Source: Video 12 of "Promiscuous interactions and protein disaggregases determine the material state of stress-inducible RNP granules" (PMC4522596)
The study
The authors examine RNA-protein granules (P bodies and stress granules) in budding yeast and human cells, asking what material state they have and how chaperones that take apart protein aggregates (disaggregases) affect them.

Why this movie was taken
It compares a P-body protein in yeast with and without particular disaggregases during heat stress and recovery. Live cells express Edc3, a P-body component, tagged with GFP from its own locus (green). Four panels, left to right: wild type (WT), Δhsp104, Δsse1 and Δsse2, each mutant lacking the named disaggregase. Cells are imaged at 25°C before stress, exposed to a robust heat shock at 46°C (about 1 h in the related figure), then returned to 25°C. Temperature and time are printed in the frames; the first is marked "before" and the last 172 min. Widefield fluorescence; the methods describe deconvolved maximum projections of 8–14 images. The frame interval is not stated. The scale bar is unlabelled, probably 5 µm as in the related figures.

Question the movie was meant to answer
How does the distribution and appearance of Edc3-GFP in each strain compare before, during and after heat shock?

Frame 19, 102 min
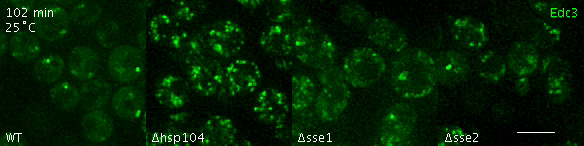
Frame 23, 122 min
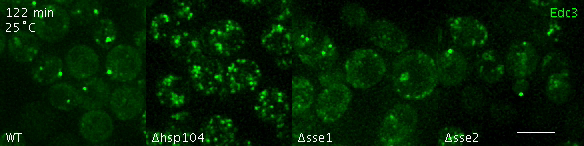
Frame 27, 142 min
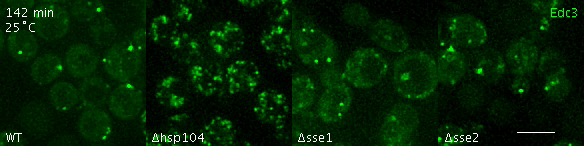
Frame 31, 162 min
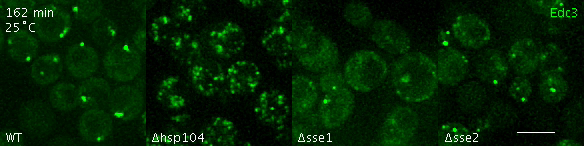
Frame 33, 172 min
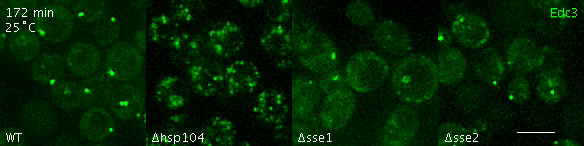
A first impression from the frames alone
A second, late wave of bright mobile P bodies starts at a similar time in three strains, about an hour after cooling. WT cells are mostly diffuse at 97-117 min, then many hold bright foci that move or vanish between frames through 172 min, more than before heating. Compact roaming foci become prominent in some Δsse1 and Δsse2 cells from about 117-127 min, although these strains clear heat-formed foci at different rates. If the second wave were simply the tail of chaperone-driven clearance, its timing should follow clearance. The similar onset suggests a shared cause: incomplete return of translation, a programmed late recovery phase, glucose depletion in the chamber, or light stress. WT and a few mutant cells already carry some mobile foci earlier, so this is an increase and not a clean start.

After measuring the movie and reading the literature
Roaming P bodies return late after heat shock
About an hour after a severe heat shock ends, wild-type yeast gain bright, roaming clusters of an RNA-decay protein (more in 9 of 10 cells counted), a smaller rise appears in a few cells of two chaperone mutants and none in cells lacking Hsp104, but there is no unheated control, so heat recovery cannot be told from time on the microscope.

The decisive control comes first because it is missing: no unheated Edc3-GFP cells imaged for the same time are among the listed movies, and translation is not measured. Cause is therefore open.

What is seen. At 46°C Edc3 collects in foci that mostly keep their place between frames 5 min apart. In wild type these dissolve on cooling, and a roaming set then rises: corrected for detection, about 3 per frame at 72-117 min, 8.6 at 122-142 and 11.1 at 147-167. The step is at 122 min (95% CI 122-132). Nine of ten outlined cells gain and one is unchanged, 19 to 50 events. Seven of ten already had some, so it is an increase.

The mutants are weaker. Δsse2 rises from 1.9 to about 4.4 and Δsse1 from 0-0.9 to 1.7-3.1. By cell, 2 of 7 Δsse2 cells gain and 1 loses; 3 of 7 Δsse1 cells gain. Steps are 127 min for Δsse2 and 137 for Δsse1, the latter not significant (p=0.09). A similar onset is compatible with the data and established only for wild type and the Δsse2 field.

My first metric was flawed. Spots added to Δhsp104 were almost never recognised, so its zero meant nothing. A calibrated version finds about half of such spots and still scores none in all ten Δhsp104 frames at 122-167 min, though one 107-min frame scores 4.

In Video 13 a late rise recurs with Medium and Low Hsp104, to similar levels, and not with High. The delay after cooling differs from Video 12 (about 85-105 against 50-60 min), which argues against one fixed clock. All three strains also had about 5 roaming foci per frame at 38°C before severe heat, so these look like ordinary stress P bodies. Nrp1 granules do not return in Video 11.

Inference: loss of the fixed assemblies, which needs Hsp104, permits ordinary P bodies to form again. Against this, Δsse1 and Δsse2 do not order by clearance, wild-type cells show no relation between fixed and roaming foci, and High Hsp104 has no rise. Glucose, light or a recovery programme could each be the trigger; Edc3 bodies roam in low glucose.

The paper discusses persistence in Δhsp104. Figure 7C shows wild-type late foci without comment; the Lsm4 figure shows wild type nearly diffuse. Figure 7 supplements 1 and 2 show no recovery and already have Edc3 foci at 25°C. The nearest paper proposes new foci from resumed translation in an eIF3a mutant. What is left as new is a counted late rise in one wild-type field.

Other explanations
1. Chamber or imaging stress (glucose, crowding, light); decisive control absent. For: static four-chamber dishes, all conditions on one clock; low glucose gives roaming Edc3-GFP bodies (PMC4053424); onset in WT and Δsse2 is similar; roaming foci exist in Video 13 at 30-38°C. Against: the step is at 122 min of elapsed time in Video 12 but 237-252 in Video 13 (conditions and light dose may differ); High Hsp104 declines to 1.7 late in the longest movie; Nrp1 granules do not return. About 0.4 as the trigger.
2. Late recovery phase or incomplete return of translation. For: WT step 50-60 min after cooling. Against: in Video 13 it is about 85-105 min after cooling, so no fixed delay; translation not measured. About 0.35 as the trigger.
3. Tail of heat-formed foci that become mobile. For: 7 of 10 WT cells have roaming foci before 122 min. Against: roaming and very bright foci increase again. About 0.15.
4. Detection artefact (fewer fixed foci make roaming ones easier to score). It explained the first Δhsp104 zero and inflated the first Δsse1 rise (detectability 0.32 to 0.51), but not WT (0.59 to 0.62), and the rise remains after calibration. About 0.05 for WT, 0.15 for the mutants.

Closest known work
Nearest, PMC8153170 (opened by passages): recovery from 42/46°C; foci remaining late are proposed to be either uncleared or 'new foci raised due to the resumed translation'; Dcp2 foci move during recovery. Same: possible new foci late in heat-shock recovery. Differs: eIF3a mutant and stress-granule marker, no P-body counts over time. Left as new: a counted late rise of roaming Edc3 foci in WT after 46°C, without one for Nrp1.
PMC4522596 (source, opened): same data, late rise not described.
PMC4053424 (opened by passages): roaming Edc3-GFP bodies in low glucose, moving to the bud; no heat.
PMC3581570 (opened by passages): eIF2α joins dissolving heat granules; no late P-body wave in the passages read.
PMC4536325 (opened by passages): Hsp70/Hsp40 clearance after azide; no late Edc3 rise in the passages read.
PMC8910029 (opened by passages): P bodies accumulate after exponential phase.
PMC3953815 (not opened, search abstract only): two waves of mRNA into P bodies during nutritional stress.

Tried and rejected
Plain peak counts do not separate fixed from roaming foci. First transient metric: rejected for Δhsp104 and for comparing strains after the injection test; replaced in a check. Claims withdrawn: first-metric Δhsp104 zero as a negative control; strain ranking by first-metric counts; later and smaller rise with Low than Medium Hsp104; '1-3 mutant cells'. The mutant series typed by hand in a check were incorrect or short, so the Video 12 step fits are quoted from the exact series; Video 13 step intervals are from a check. A check failed with an error. Label text inflated Δsse2 counts in a check and was masked later. Debris outside cells rejected for WT; for Δsse2, 18% of transient foci fall >2 px outside a mask that misses dim cells.

